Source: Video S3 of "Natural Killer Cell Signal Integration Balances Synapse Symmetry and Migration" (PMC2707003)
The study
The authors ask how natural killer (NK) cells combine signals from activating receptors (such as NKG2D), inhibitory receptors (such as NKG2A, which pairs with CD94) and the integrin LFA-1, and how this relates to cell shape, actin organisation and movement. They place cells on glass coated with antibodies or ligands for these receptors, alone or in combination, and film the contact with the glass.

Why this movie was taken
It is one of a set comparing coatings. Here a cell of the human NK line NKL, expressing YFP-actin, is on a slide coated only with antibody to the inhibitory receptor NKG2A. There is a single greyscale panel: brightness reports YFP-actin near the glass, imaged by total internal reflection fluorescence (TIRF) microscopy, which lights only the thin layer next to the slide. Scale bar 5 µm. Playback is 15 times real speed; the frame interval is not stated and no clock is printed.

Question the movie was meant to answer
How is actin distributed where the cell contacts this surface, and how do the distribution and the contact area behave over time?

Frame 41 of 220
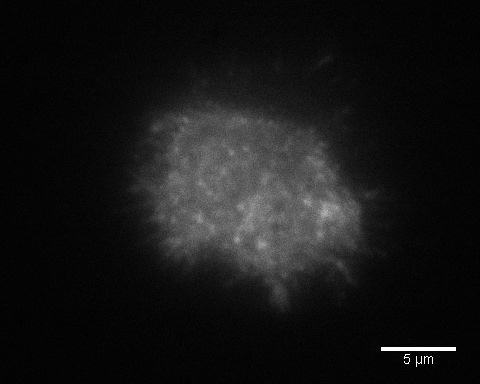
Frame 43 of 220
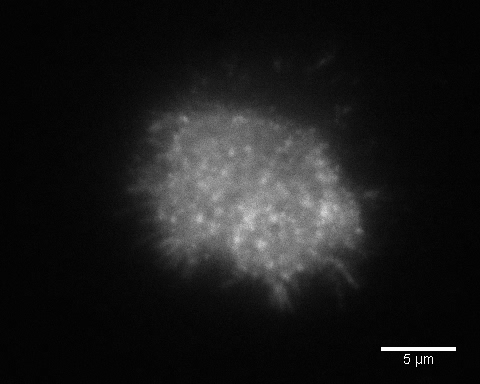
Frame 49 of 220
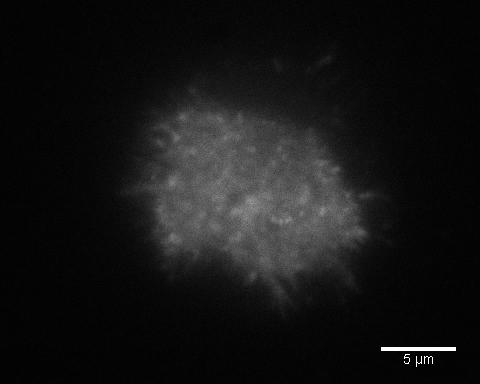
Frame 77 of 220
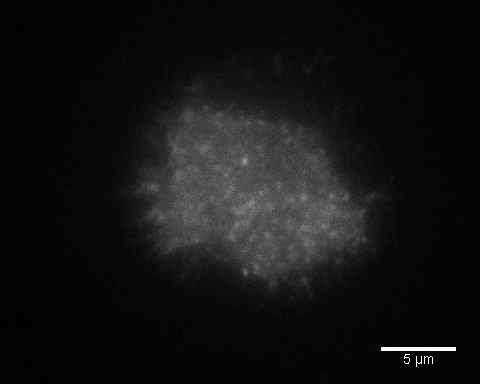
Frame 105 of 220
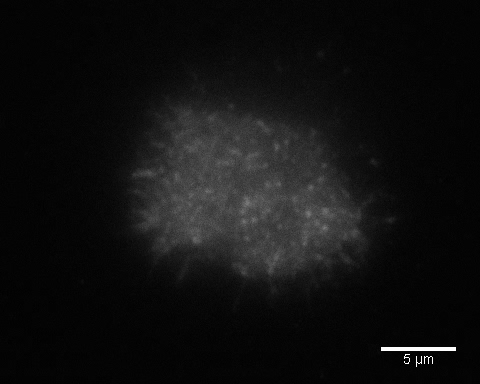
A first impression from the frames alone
One central site repeatedly builds, loses and rebuilds an actin patch, ridge or arc. Frames show dense actin returning to nearly the same place (around frames 38, 51, 76, 107, 133-144, 157, 169-176 and 201), with weak or absent intervals between. Its form varies: diffuse patch, diagonal ridge, half-ring (frame 138), compact cluster. The recurrence suggests a positional memory that outlives the actin, for example a clathrin plaque, a podosome-like adhesion, anti-NKG2A-clustered receptor, or a centrosome or granule docking region. Such an organised site is not expected from random basal turnover on an inhibitory-only surface. Its identity is inference.

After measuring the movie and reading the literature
A lasting, flickering actin patch under one cell
Under one natural killer cell sitting on an inhibitory antibody, a bright actin patch about a micrometre wide stayed in one place for most of the film, brightening, dimming and changing shape rather than repeatedly vanishing and coming back.

One cell, one patch: that is the whole sample. The cell rests on antibody to an inhibitory receptor and barely moves, so one can ask whether its cortical actin has fixed addresses. The first reader saw one site repeatedly build, vanish and rebuild.

The site exists. After correction for bleaching and local background it tops the map in both halves of the film, has above-local signal in 218 of 220 frames, and its occupancy of 92% compares with a 12% median elsewhere and exceeds shuffled nulls. Over 12 detection settings it ranks first to third.

The history told about it does not hold. There are two to four episodes of presence, within the range of other sites. The patch is weak through frames 1-30, where defocus explains only part; it strengthens at about frame 31 and then persists, with one real dip near frames 115-121 and fading at the end in the strictest settings. Even in that dip the centre is about 9% brighter than its surroundings. What varies is strength, by 0 to 24%, and shape: a double spot becomes an arc and then a bar in frames 133-144. The swings follow neither global flicker nor, after frame 30, focus, and show no clear rhythm.

The best reading is a lasting zone of dense actin with changing filaments inside. The main test against it, a membrane marker, is missing. The available substitute did not settle the matter: the dim floor inside the patch is raised too and moves with the peaks as at ordinary sites, as closer contact with the glass would give, while internal contrast is also higher than usual, as filaments would give. Apposition therefore stays a serious rival.

Nor is the site clearly special in kind. A rim patch is equally persistent, and the whole footprint keeps its texture, with a correlation of 0.45 after 160 frames even without this site. One of four other movies has an interior persistent patch, on another coating. A memory that outlives the actin is not needed. Plaque, adhesion, receptor cluster and centrosome are untested; the centrosome is unlikely, lying 0.87 um from the surface in unstimulated NK cells.

The source paper shows a still, a line profile and the absence of a ring. A later paper describes dense cortical mesh on anti-NKG2A; podosomes fluctuate in place. What remains new is one cell's time course, of modest interest.

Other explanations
1. Closer membrane apposition, or a thicker layer of unpolymerised YFP-actin, at a fixed spot: about 35%, and it may well supply the steady baseline. For: the dim floor inside the patch is also raised (1.075 x ring, top of all sites), and floor and peak move together as at ordinary sites (correlation 0.45 v. 0.49); S4 also has a broad bright zone. Against: arc and double spot change over a few frames, and the higher internal contrast.
2. A specific organised site (clathrin plaque, podosome-like adhesion, receptor cluster, granule or centrosome docking): about 10%. For: fixed position, about 1 um size. Against: no marker, no repeated ring with a core, no period; the MTOC was 0.87 um from the surface in unstimulated primary NK cells, beyond usual TIRF depth (established knowledge).
3. Chance meeting of independent random foci: under 2%; occupancy exceeds shuffled nulls. Those nulls do not preserve the stable texture, so they do not show this site is a special structure.
4. Optics: about 3%. Fixed illumination cannot give 0-24% modulation and changing shapes; defocus accounts for part of the early weakness only.

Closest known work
Nearest: PMC3172219 (opened, passages), super-resolution of NKL and primary NK cells on anti-NKG2A glass; dense central cortical actin mesh kept (unchanged in primary cells). Same: actin across the inhibitory contact. Left as new: only the time course, i.e. one micrometre patch lasting about 190 frames in one cell.
PMC4355629 (opened, passages): WASP-dependent actin foci in activated T cells; tied to TCR signalling, no lasting single site in passages read.
PMC6898998 (opened, passages): foci lifetimes comparable with actin turnover in primary T cells, absent in Jurkat.
PMC10202956 (opened, passages): podosome core actin oscillates in place; integrin clusters with a period, which is absent here.
PMC5511353 (opened, passages): clathrin plaques with actin and N-WASP; candidate mechanism only.
PMC4802043 (opened, passages): centrosomal actin in resting lymphocytes; not shown at the glass.
PMC12936205 (opened, passages): actin waves in T-cell synapses; travelling.
PMC5316839 (not opened; abstract): self-organised actin patterns in adherent HeLa cortex.

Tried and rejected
Excess recurrence: 2-4 episodes under 12 settings, within the range of other sites. Periodicity: none clear. Coupling to rim patch: correlation -0.02. Flicker, and focus after frame 30, as cause of the swings: rejected. Apposition by floor-versus-peak: tried, did not exclude it. My first reading that early gaps were simply defocus was narrowed: only frames 27-30 are clear outliers. Site-permutation null replaced by toroidal shuffles. Cannot be run here: membrane dye, NKG2A/clathrin/vinculin/centrosome markers, more cells.

